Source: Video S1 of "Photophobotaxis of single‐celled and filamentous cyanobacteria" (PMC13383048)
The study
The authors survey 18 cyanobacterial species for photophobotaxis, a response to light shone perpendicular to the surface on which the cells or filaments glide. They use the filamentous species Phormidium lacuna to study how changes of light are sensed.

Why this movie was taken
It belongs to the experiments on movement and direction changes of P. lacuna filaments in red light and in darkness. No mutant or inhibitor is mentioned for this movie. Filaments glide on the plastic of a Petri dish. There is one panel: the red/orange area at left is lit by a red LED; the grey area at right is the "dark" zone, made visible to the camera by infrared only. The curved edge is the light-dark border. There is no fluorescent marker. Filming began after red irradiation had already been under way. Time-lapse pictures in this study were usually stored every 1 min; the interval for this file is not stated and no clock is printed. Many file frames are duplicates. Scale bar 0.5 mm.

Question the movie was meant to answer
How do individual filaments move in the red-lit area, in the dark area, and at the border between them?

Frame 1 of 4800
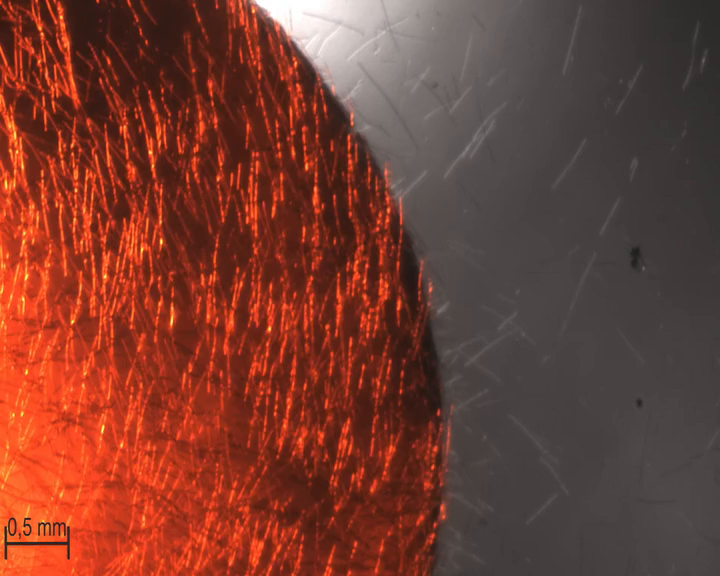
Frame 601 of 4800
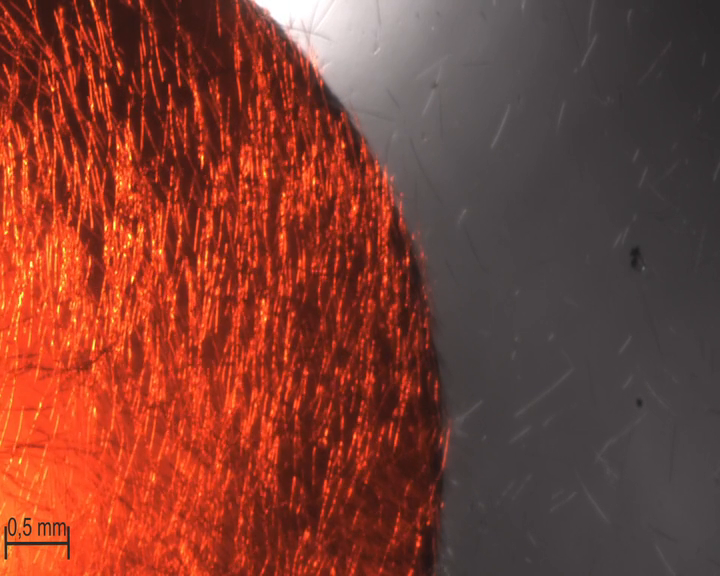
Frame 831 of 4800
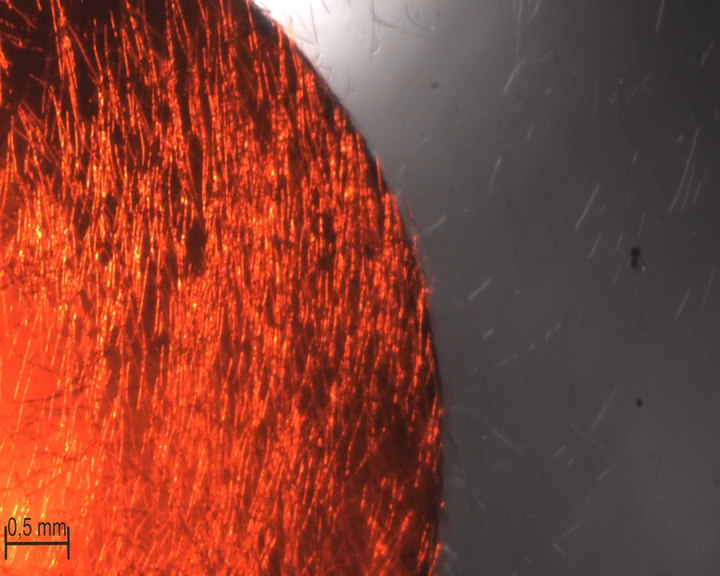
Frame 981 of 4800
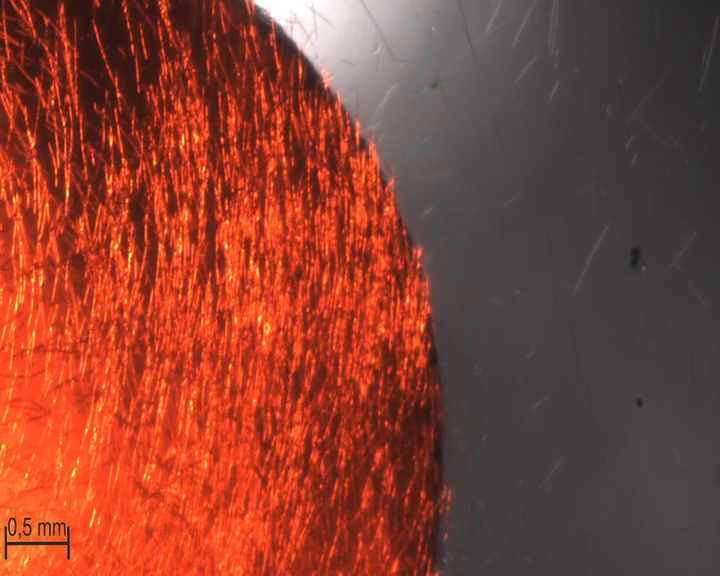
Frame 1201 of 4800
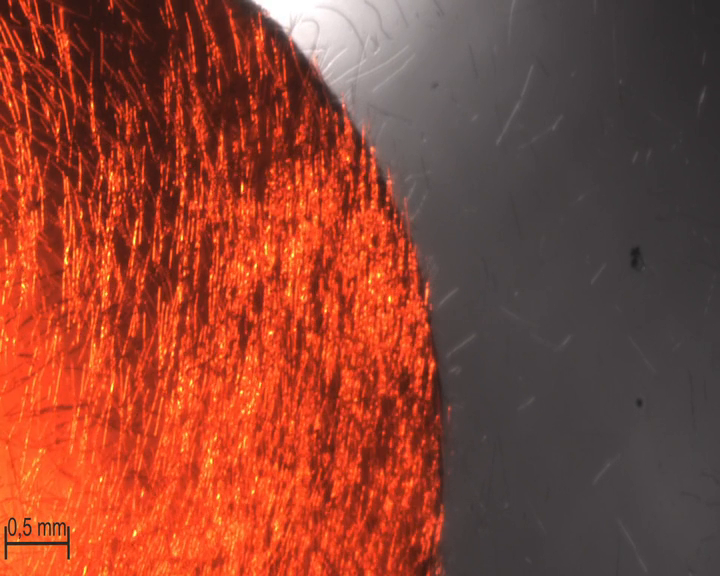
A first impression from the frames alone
Outward-gliding filaments reverse far from the edge more readily than inward-gliding ones. From the tracking recorded in the notes: 51 reversals from outward travel against 11 from inward travel, although outward gliding was only about a fifth of the path. Individual cases include a reversal near 1593 in a filament more than 1 mm out, and others near 2441 and 2590. A simple step-down trap acts only at the edge and does not predict this asymmetry. Possible causes are a weak stray-light gradient, memory of a recent light drop, or a tracking bias in which filaments are lost or swapped.

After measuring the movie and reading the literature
Filaments in the dark keep heading for light
In one movie, filaments gliding more than half a millimetre outside a red-lit spot, in nominal darkness, turned back about eight times more often per distance when heading away from the light than when heading towards it, which is not the random movement the authors describe.

No red-off control or light measurement exists for this movie, so what follows establishes a behaviour, not its cue.

The light-trap model for Phormidium lacuna says filaments wander at random and are held because they reverse on crossing from light to dark. Well outside the edge, such a filament should turn back equally often whichever way it heads. In this one movie it does not. I tracked filaments in the grey zone independently. More than 0.6 mm from the border, 162 of 228 turns came from outward gliding, although outward gliding was under a quarter of the path: 162 turns in 160 mm against 66 in 547 mm, a ratio of 8.4 per millimetre (95% CI 6.4-10.9). In a direction-blind check, 20 of 24 outward and 16 of 24 inward turns were genuine, so tracking errors dilute rather than create the effect. It persists for isolated filaments, beyond 1 mm, and in every third of the movie.

The turn rate rises smoothly from 0.05/mm straight towards the light to 1.1/mm straight away. The favoured heading rotates with position to point into the red field rather than at the infrared glow, and the outward rate barely changes out to over 2 mm. Memory of a recent light exit fits this poorly, but most outward tracks begin in mid-field with unknown history. Fixed polarity with capture at the edge is weakened: after 312 turns, heading, not previous run length, predicted the next reversal. Differences among filaments may inflate the ratio: in 155 tracks showing both headings it is 2.9.

I infer a biased walk towards the lit field. Scattered red light is the likeliest cue, but excess red in the image ends within about 0.4 mm while the bias does not, and earlier work found no response of this species to unilateral light. An oxygen or other chemical gradient from the lit biofilm remains open.

The source paper calls movement random, pools dark-zone turns without heading, and leaves spatial sensing untested; Figures 2 and 3 do not show the bias. In kind it is known: Phormidium is reported to suppress reversals towards light, and this has been modelled. For P. lacuna the nearest report is an unquantified impression of a stray-light effect. What is left as new is the measured bias in this species, in a zone treated as dark, which contradicts the random-movement description of Video S1.

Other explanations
Percentages are rough.
1. Tracking swaps or losses. 12 of 48 blind-scored turns were false or unclear, but 20/24 outward against 16/24 inward were valid, so errors dilute the effect; isolated filaments agree. 2% as main cause.
2. Memory of a recent light exit. Against: outward rate does not decline to over 2 mm; outward runs begun at a turn seen in the dark still end at 1.23/mm against 0.26/mm inward. Limit: of 163 outward turns, only 5 trace to the border, 27 to an observed dark turn, and 115 are tracks first seen in mid-field, so most have unknown history; a time-since-exit test could not be made. Of 22 runs seen emerging from the border, 5 ended in a turn. 7%.
3. Fixed head-tail polarity plus capture at the edge, without sensing. After 312 turns, heading predicts the next reversal (1.51, CI 1.18-1.90) and previous run length does not (-0.04, CI -0.40 to 0.30). Prior runs are often truncated, so this rival is weakened, not excluded. 8%.
4. Symmetric reversals with mixed rates among filaments. Predicts near-equal turn counts, not 162:66. In its favour: restricting to 155 tracks with both headings lowers the ratio to 2.9, so mixing, or selection of frequent reversers, may inflate the pooled ratio. 4% as whole cause.
5. Oxygen, CO2, pH or heat gradient from the lit biofilm. Same target, not tested, could extend millimetres. 15-20%.
6. Attraction to the infrared glow. Directions disagree in all three bands. 2%.

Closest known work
Nearest: PMC5812497 (opened), a review: Phormidium suppresses reversals when migrating towards a light source (citing Gabai 1985, which I did not open). Same rule; differs in species and in a deliberately imposed light source.
PMC3138769 (opened): simulation based on Gabai, reversal probability set by head-tail light difference, different reversal periods for moving into lighter or darker areas. Same rule, not a measurement.
PMC8794177 (opened): P. lacuna; no response to unilateral light; random-direction model; an unquantified 'impression' that stray light induces gathering. Same species; no turn statistics by heading.
PMC11499643 (passages opened): Oscillatoria lutea reverses on entering the dark; no heading bias far outside in the passages read.
PMC2781859 (passages opened): biased random walk in prokaryotes, general.
Left as new: turn rates by heading and distance for P. lacuna in the nominally dark surround of a light trap, contradicting the random-movement description of this video.

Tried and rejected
No exact duplicates among kept frames. Side-lobe double detections removed. Per-frame rates printed in a check are wrong by a factor of 8 and unused (correct ones). Tangential up/down ratios change side with the restriction (0.47, then 1.31), are confounded with heading, and are unused. The first kymograph reading (about 24/30 and 21/30 clear) was unblinded and is superseded by checks. Counts of 162/66 (step table) and 163/67 (run table) differ by one through the heading cut-off. Not run because impossible here: red-off control, light measurement, time since light exit, replicate movie.

